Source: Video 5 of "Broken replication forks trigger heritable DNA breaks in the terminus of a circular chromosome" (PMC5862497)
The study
The authors use time-lapse microscopy and sequencing of Escherichia coli to follow DNA in the chromosome terminus, the region opposite the replication origin, in mutants affected in DNA double-strand break repair. recB mutants lack the RecBCD enzyme and cannot carry out normal break repair.

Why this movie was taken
It shows recB cells with the usual circular chromosome, as a comparison for recB cells with an artificially linearized one. According to the text, the circular control carries the tos site but lacks the telomerase TelN that would linearize it. Cells make yGFP-ParB, which binds a parS site inserted at yddW, about 23 kb from dif in the terminus; each bound site appears as a bright green focus. Unbound protein is probably the fainter green in cells; the magenta is not explained. Single panel, live cells on M9 glucose agarose at 30°C. The number in the frame is the frame number (1 to 61); the methods give one frame every 10 min. Scale bar 2 µm.

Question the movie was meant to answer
How do the fluorescent foci behave as cells grow and divide over successive generations?

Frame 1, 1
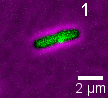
This is a single *E. coli* cell whose circular chromosome is tagged in the terminus, where the two replication forks from the origin meet. yGFP-ParB loads onto parS at yddW, so a focus reports that this DNA is present and where it lies. In *E. coli* generally, the terminus is copied last and held near midcell by MatP and its links to the division machinery. As the septum closes, FtsK pumps DNA toward dif, where XerCD can separate joined chromosomes, and each daughter receives one terminus. RecBCD normally processes double-strand ends and loads RecA for repair. Without it, a broken terminus cannot be mended this way and may be degraded, which would leave a cell with diffuse ParB but no focus. The movie therefore tests whether every daughter inherits a focus.

The cell now appears late in its cycle: it is nearly 4 µm long and slightly narrowed near the middle, probably an early division constriction. One terminus focus lies just beside that site, against one side of the cell, as expected for a terminus awaiting segregation. It is broad, so it could be one locus or two unresolved sister copies. Unbound ParB fills the rest of the cytoplasm, and nothing yet indicates DNA loss.

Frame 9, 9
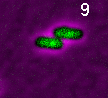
The cell has divided, and its terminus had been copied and shared between both halves before it did. Within about 10 min the single focus gave way to two, one on each side of the constriction, so the broad starting focus was probably two unresolved sisters, or one locus about to be copied. The focus farther from the septum then moved back toward it, and by frame 5 both lay at the nascent poles. This fits FtsK pumping DNA toward dif as the septum closes, although pumping is not itself visible.

The daughters then pivoted apart. One keeps a compact focus that is leaving its new pole for the cell interior, the usual path of a newborn's terminus. Its sister had no clear focus at frame 6, regained a weak spot near its new pole at frame 7, and now shows only a diffuse one just past midcell. That return makes a locus moving out of the focal plane, or loosely bound ParB, more likely than terminus DNA being lost without RecBCD. Whether a compact focus returns will help decide.

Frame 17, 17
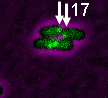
The sister whose terminus was in doubt had kept it, and has now copied it and passed it on: a compact focus returned near midcell by frame 10, so its weak signal at clock 9 was not loss of the locus.

Two copies were resolved in this cell at frame 12, then came back together as one bright focus at midcell. At frame 16 that focus sat in the constriction, and now one fainter focus lies at each nascent pole. Copied termini therefore separate briefly but stay close until division, probably through MatP, remaining links between sisters, or FtsK drawing both toward the septum. Terminus DNA lying in a closing septum could be vulnerable if sisters were still tangled or joined, but both halves received a copy here, roughly 110 min after the previous division.

The other cell runs slightly later: its focus moved to midcell and has just resolved into two, without a clear constriction. No lineage has lost its terminus so far.

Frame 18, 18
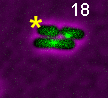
One daughter of this division has probably lost its terminus. The locus at its new pole at clock 17 is gone 10 min later: the cell shows only diffuse ParB, so the protein is present but has no parS cluster to mark, and the asterisk singles out this cell. Its sister keeps one compact focus, now brighter and moving inward from the new pole.

This one-sided loss fits a break made as the septum closed on terminus DNA that was still joined or tangled, with the broken end then degraded by other nucleases because RecBCD cannot start repair. Neither the break nor the degradation is visible. The locus could be out of focus, as at clock 9, or pulled back into the sister before the septum sealed, so the "both halves received a copy" at clock 17 may not have been final. Continued absence would support loss.

In the older neighbour, the two copies have come back together at midcell, beside a slight constriction, repeating the pre-division pattern.

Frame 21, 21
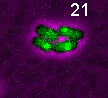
The older neighbour has divided and passed a terminus to each daughter, so the same closing septum need not cost either cell its DNA. Its copies merged into one bright mass across the constriction at frame 19, then parted to the two new poles by frame 20. One daughter's focus now lies just inside its new pole, while the other's has already crossed beyond midcell. Terminus DNA therefore leaves the pole quickly once released from the septum, probably as MatP and division-site links let go.

The cell marked at clock 18 still has only diffuse, grainy ParB after about 30 min. This outlasts the doubtful gap around clock 9, making loss of parS more likely than a focal-plane effect. It has lengthened slightly, so losing this region has not visibly stopped growth so far. Its sister retains its focus, but the inward movement I described at clock 18 was not steady: the locus returned to the new pole before moving in again.

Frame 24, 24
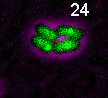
The cell marked at clock 18 still shows no compact terminus focus after about 60 min, while the other three cells each keep one, which further supports loss of its parS-bearing DNA. It still contains diffuse ParB, in grainy patches that shift from frame to frame, so lack of the protein cannot explain the missing focus. It has barely lengthened over this half hour while the others have grown a little, so the slight growth I noted at clock 21 may not be continuing.

Its sister's locus is intact but mobile: it jumped from a quarter of the way along the cell, near the new pole, to midcell within 10 min, drew back part of the way, and is now at midcell again. In the recently divided pair, one terminus still lingers at the new pole, while the other has drifted back toward midcell. Leaving the pole can therefore be slow, contrary to my "quickly" at clock 21. Release from division-site links probably varies between cells. No focus has clearly doubled yet.

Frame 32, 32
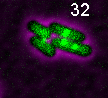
The terminus has been copied in one daughter of the frame-19/20 division: its single focus has resolved into two near midcell within the last 10 min, about two hours after birth. The cell has lengthened by nearly half and shows no clear constriction, so the copies are separating before division, as in earlier generations. The sister of the focus-less cell has also grown. Its locus wandered back near the new pole by frames 25–28, then settled at midcell from frame 29. It is now broader, perhaps two unresolved copies.

The focus-less cell has stayed that way for about 140 min and barely elongated, so damage or DNA loss is probably impairing its growth. My clock 21 reading that growth was unaffected now looks too optimistic.

The fourth cell's locus left the new pole and appeared near midcell at frame 31, but only a faint patch remains. As at clock 9, one weak frame cannot distinguish focal drift from loss, and this cell is still growing.

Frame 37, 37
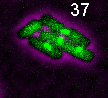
The focus-less cell's sister is entering division with terminus DNA at the division site: by frame 37 a notch has formed in its side, and its ParB focus is stretched along the cell axis beside it. The focus changed shape repeatedly but never split cleanly, so it is probably two sisters held together by MatP or by unresolved links. This is the arrangement that preceded both earlier divisions, including the one followed by loss. The arrows at frame 33 mark this cell's focus region, perhaps two copies I cannot separate.

In the longest cell, the two copies came together at frame 34, then separated by frame 35 and have stayed apart without a clear constriction, so cohesion is reversible. The fourth cell regained a compact focus by frame 34, so its faint signal at clock 32 was not loss of the locus.

The focus-less cell remains so after about 190 min and has hardly elongated. Its growing neighbours are probably pushing it round, since it pivots without growing.

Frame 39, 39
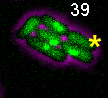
A second division has left one daughter without a visible terminus locus, and it is in the same lineage as the first loss. The constricting cell split by frame 38 with all its compact ParB signal on one side of the new septum. Its marked daughter has only diffuse ParB at frames 38 and 39. The daughter that kept signal now shows two adjoining foci just inside its new pole, so both parS copies may have been drawn into it as the septum closed, although a break and degradation of other terminus DNA is equally possible. Recurrence suggests that the earlier damage left the retained chromosome prone to further loss, for instance through an unrepaired end, but two events cannot establish this.

The longest cell now appears pinched between its two copies, one of which has moved back toward the division site. The fourth cell's focus resolved into two at frame 38, but only one is clear now. The first focus-less cell remains so after about 210 min.

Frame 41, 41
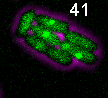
The longest cell has probably finished dividing, with one terminus in each daughter. Its two foci nearly doubled their separation by frame 40 and then held, so each locus left its new pole for the daughter's interior within about 10 min, as if released from the septum. This lineage has again shared its terminus evenly, while the neighbouring one has not.

The daughter marked at clock 38–39 still shows only diffuse ParB after about 30 min, which strengthens the case for loss. Its sister's two adjoining foci have become one compact focus, now near midcell, with only a faint patch beside it at frame 40. The copies may have merged or overlapped, or one may have been degraded. My suggestion that this cell captured both copies therefore remains unproven.

The fourth cell's focus has faded to a diffuse patch; given its earlier recovery, this is not yet loss. The first focus-less cell is unchanged after about 230 min.

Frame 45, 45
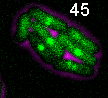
The fourth cell had kept its terminus DNA and has now shared it: one compact ParB focus appears in each half at frame 42, beside a new notch in its flank. By frame 43 the halves lie at an angle, with a gap opening beside the far one, so division is probably complete. Its faint signal at clock 41 was therefore not loss.

Both daughters' foci then fluctuate. One nearly vanishes at frame 43 and is compact again now, while the other appears as two small adjoining spots before becoming a diffuse patch. Movement out of focus or changing ParB clustering could explain this, so the patch is not yet evidence of degradation. The longest cell's daughters both retain their loci; each focus looked elongated or two-lobed briefly, then compact again, so copying is not established.

The first and second focus-less cells remain so after about 270 and 70 min, in contrast to these transient fadings, which supports real loss of parS DNA in both.

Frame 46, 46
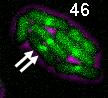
One newborn daughter of the fourth cell may now have two terminus copies lying side by side. Its single compact ParB focus has become two touching, dimmer lobes, marked by the arrows, as if the same ParB were now shared between two parS sites. This comes only about 30 min after the probable division, whereas an earlier cell resolved two copies about two hours after birth. Fresh replication would therefore be early, so the lobes could also be a stretched locus or brief ParB rearrangement, as in its sister. They must stay apart in later frames to count as copies.

That sister's diffuse patch has tightened slightly, which favours a retained locus. One daughter of the longest cell shows a weaker, more spread focus while the other's stays compact; earlier foci recovered from similar fading, so this is not evidence of loss.

The first focus-less cell is unchanged after about 280 min. The second, born about 80 min ago, still has only diffuse ParB, but a shallow notch has formed in its outer flank near midcell. It may be starting to divide without a visible terminus locus.

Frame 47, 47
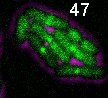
The second focus-less cell is dividing, although it shows no terminus locus. Its notch has deepened within 10 min, and ParB fades at midcell, leaving two short halves with diffuse signal in each. Losing parS therefore does not always stop growth at once: this cell has lengthened a little and built a septum about 90 min after birth, while the first focus-less cell has hardly grown in about 290 min. How much DNA each lost, or how much of the products of lost genes remains, could explain the difference. The earlier divisions passed a locus to at least one daughter; here neither half shows one.

The arrowed newborn's two touching lobes have come back together as one small, compact ParB focus. Either a single locus briefly stretched, or two cohesive sisters re-merged, as in earlier cells; this frame cannot separate these.

Its sister keeps a small focus that has tightened further, supporting a retained terminus there. In the adjacent daughter of the longest cell, the formerly compact focus is now dimmer and spread, and the focus nearest the colony's opposite flank has also become diffuse. Earlier foci recovered from similar weakening, so this is not yet evidence of degradation.

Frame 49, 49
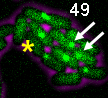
Four focus-bearing cells are now dividing or have just divided, and they are not sharing the terminus alike. In the arrowed cell, two ParB foci move apart, one compact and one diffuse. In the cell beside it, one extended patch resolves into two compact foci by frame 48, which are now far apart. Small gaps between the foci in both suggest septation, with one terminus in each half so far.

The asterisked daughter has only diffuse ParB, while the compact signal, now weak, lies on the other side of the apparent division. It comes from the cell whose focus was two-lobed at clock 46, so those lobes may have been two copies after all. At the colony's lower edge, a cell held two adjoining foci at its constriction at frame 48. One focus now remains, in one half only. Breakage followed by degradation could explain both, as could both copies being drawn to one side or focal drift.

The asterisked cell comes from a lineage with no previous loss, so prior damage is probably not required. The top cell's faded focus has recovered. The second focus-less cell now lies as two short cells, still with only diffuse ParB.

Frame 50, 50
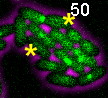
The uppermost cell's lineage is losing a terminus for the third division running. Its ParB focus, stretched along the cell axis at frame 49, is now a single compact focus on one side of a shallow notch, and the newly asterisked half has only diffuse ParB. This cell is the focus-keeping daughter from the division at frame 38, itself the sister of the first loss at frame 18. Such transmission is known in recB cells, where most first losses recur at later divisions and a mark on the retained chromosome has been proposed (PMC5638614). One frame cannot yet exclude focal drift here.

The cell arrowed at clock 49 also looks unequal. The compact focus in its far half has gone, and two foci now lie in the other half, so one copy may have been degraded while the sister's locus doubled, or both copies ended on one side. In its neighbour the far half keeps only a weak patch, while the near half's focus is bright and stretched.

The daughters from the earlier asterisked division have pivoted apart. The marked one still has no focus, and its sister's weak focus has spread into a diffuse patch. At the lower edge, one daughter has a focus in its interior and the other only a patch, so inheritance there is undecided.

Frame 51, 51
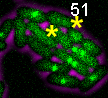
The uppermost cell's division now looks unequal in terminus inheritance. The notch has deepened, and the retained ParB focus has moved away from it into one daughter's interior, while the asterisked daughter has only diffuse ParB for a second frame. Release from the septum would explain the inward movement.

The two central divisions now look the same. A new asterisk lies between their far daughters and probably marks the one from the cell arrowed at clock 49, although the cells are tightly packed. That daughter has had no focus since frame 50, and the far daughter of the neighbouring division has now lost its weak patch as well. Each of their sisters holds two adjoining foci. Both foci may be copies of the kept terminus, or one may have come from the other side of the septum.

The sister of the cell asterisked at clock 49 has regained a compact focus, so only one daughter of that division lacks a locus. At the lower edge, the daughter with a diffuse patch has also regained its focus, so that cell divided evenly. Of the five focus-bearing cells that divided in this round, four now seem to have left one daughter without a terminus. The recoveries show that one or two dim frames cannot establish loss.

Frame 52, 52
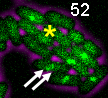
The focus-keeping sister of the cell asterisked at clock 49 may now hold two termini: its compact ParB focus has become two dimmer, touching lobes, marked by the arrows, as if ParB were shared between two parS sites. Similar lobes at clock 46 re-merged within 10 min, yet an unequal division followed, so they may be real copies; a stretched locus or loosened ParB cluster remains possible. The lower-edge neighbour's focus has also lengthened into two weak lobes.

In the colony's centre, the reverse happens in the two focus-keeping daughters. Two adjoining foci close into one elongated mass, and the pair in the cell above becomes a single bright focus. Sister termini probably stay close enough, through MatP or unresolved links, to pass in and out of resolution, so focus number at any one moment is a poor count of copies.

The uppermost pair remains unequal: one daughter keeps its focus, while its sister has only diffuse ParB for a third frame, which modestly strengthens the case for loss. The centrally asterisked cell and the adjoining far daughter regain no compact focus either, but their absence is still short.

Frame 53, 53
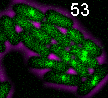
A central cell is dividing with one terminus on each side. Its elongated ParB mass has opened into two separate, dimmer foci along the cell axis within 10 min, and a small gap has formed at each flank between them, so a septum is probably closing where the copies had been held together, perhaps by MatP or remaining links. This is the focus-keeping daughter of one of the unequal central divisions, so its outcome will show whether loss recurs there. The bright focus in the cell just above has also stretched into two lobes, as has the one nearest the colony's lower tip, but touching lobes alone do not establish copying.

The cell arrowed at clock 52 does the opposite: its two lobes are now one compact focus near midcell, as is its lower-edge neighbour's. Re-merged sisters or a single locus would look alike here.

The uppermost daughter keeps its compact terminus, while its sister has only diffuse ParB for a fourth frame, making loss more likely. The centrally asterisked cell also shows no compact focus, so its loss gains some support too.

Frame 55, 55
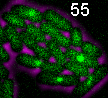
Two daughters of cells that had already left a focus-less sister now lack a terminus themselves. The cell arrowed at clock 52 has divided: gaps open on both flanks, and its compact ParB focus lies at the new pole of the outer daughter, while the inner daughter has only diffuse signal. In the colony's centre, the two halves that each held a focus at clock 53 have become separate cells. The lower one has had none since frame 54; the upper kept a weak spot at frame 54 that has now faded. Neighbouring foci are sharp, so a shift of the whole focal plane is unlikely, but local drift or loosened ParB could explain the upper cell's fading.

These fit breakage at the septum and degradation without RecBCD. Recurrence in the daughters that had kept a locus also fits the transmitted loss known in recB cells (PMC5638614).

The bright locus beside them narrowed and dimmed, then became one intense, round focus, perhaps merged sisters. The lower-edge cell's focus dissolved and re-formed within 20 min, while the lower tip's two lobes merged and parted again, so brief fading or doubling remains weak evidence. The uppermost daughter's focus is now broad and diffuse, but its sister has lacked one for about 50 min.

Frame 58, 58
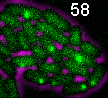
The lower-edge cell is dividing with terminus DNA at the septum. Its single bright ParB focus gives way to two dim spots at frame 56, a notch then forms, and now one half has a compact focus and the other a faint patch, both near the new poles. They are probably two sister copies. The faint daughter's inheritance is still provisional.

In the lower-tip cell, the two lobes blur, then separate into distinct foci that move apart, which supports segregation of copied termini.

The cell newly marked at frame 56, just above the lower-edge cell, is the inner daughter of the cell arrowed at clock 52. It still shows only diffuse ParB, while its sister's focus has stayed compact until frame 56 and then spread, so one-sided loss gains support. In the colony's centre, the upper daughter of the clock 53 division regains a compact focus at frame 57 and keeps it, while the lower daughter still has none. That division too has therefore probably cost one daughter its terminus, rather than both.

The uppermost daughter's locus is compact again, while its sister has lacked one for about 80 min, making loss likely there.

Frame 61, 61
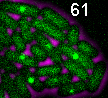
A further terminus has probably disappeared at the lower tip, where copied termini had just been segregated. The two ParB foci on either side of the notch dimmed at frame 59. One daughter then kept a focus, which has moved away from the notch, while the other has shown only diffuse ParB for two frames. As at clock 17–18, both halves held a locus before one lost it, which fits breakage at the septum and RecBCD-less degradation, though focal drift remains possible.

The lower-edge pair warns against haste. One daughter's focus dispersed, then re-formed brightly, while its sister's patch vanished, became compact at frame 60 and faded again, so that daughter probably inherited a terminus. A cell beside them also regains a focus.

The uppermost daughter's locus briefly split in two, then appeared single. Its sister has lacked one for about 110 min, and the cell marked at frame 56 still does too. Repeated one-sided loss around division, while sisters retain foci, is the movie's main pattern.

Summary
In this circular-chromosome recB lineage, terminus DNA is copied and held near midcell until division, when one daughter often seems to lose it. yGFP-ParB bound at parS reports whether that DNA is present. The first cell shared its locus evenly by frame 5 (about 40 min). At the next round, one pair held a focus at each new pole at frame 17, but one daughter had none from frame 18 (170 min). Its neighbour divided evenly by frame 20. The focus-keeping sister of the first loss divided at frame 38 (370 min), again leaving one daughter without a focus, while two other cells shared theirs evenly around frames 40–43. At frames 49–51, four of five dividing focus-bearing cells appear to leave one daughter without a focus, and two of the keepers do so again by frame 54; another probable loss comes at frame 60. The second focus-less cell itself divides at about frame 47. The likely cause is terminus DNA breaking in the closing septum and then being degraded by other nucleases, because without RecBCD it cannot be repaired. Neither breakage nor degradation is visible.

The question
Foci usually sit near midcell, resolve into two, often rejoin, and pass to the new poles at division before moving inward. Many divisions instead leave one daughter with only diffuse ParB while its sister keeps a focus, and the loss tends to recur among the keeper's descendants. The movie answers this for one colony. The pattern is clearest at frames 17–18 and 37–39, where absence lasted about 280 min in one cell and persisted through division in the other. Even inheritance is clear at frames 19–20 and 40–43. Later cases (frames 49–61) are less secure because cells are crowded and foci fade and recover. One colony cannot give a loss rate, and this movie alone cannot show what linearization changes.

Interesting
1. One lineage lost a focus at three successive divisions (frames 18, 38 and 50), each time from the sister of the cell that kept it. Two other keepers from frames 49–51 repeated the loss by frame 54. In recB cells nearly 75% of first losses were transmitted in this way, and a mark left on the intact chromosome was proposed (PMC5638614). Confidence is high for the first two losses and moderate for the later ones. What the mark is could be tested by following loci on both sides of dif in the keepers.

2. The two early focus-less cells behave differently. The first stayed about 1.7–2.0 µm long for over five hours; the second grew slightly and divided about 90 min after birth. In recB mutants, growth arrest of focus-less cells was traced to loss of hipAB near dif, which frees the toxin HipA, and cells lacking hipA keep dividing (PMC5638614). The second cell may have kept hipAB or carried enough antitoxin for one division. I am fairly sure of the behaviour, not of this cause. A second parS site near hipAB would test it.

3. Three of the unequal divisions at frames 49–51 are in the branch that had shared its termini evenly at two earlier divisions, and they come within about 20 min of each other. They could be independent breaks, or a shared inherited defect whose expression skipped generations, as transmission sometimes does in recB cells (PMC5638614). Confidence is low, since crowding makes these cells hard to follow. Pedigrees from many colonies could test for clustering.

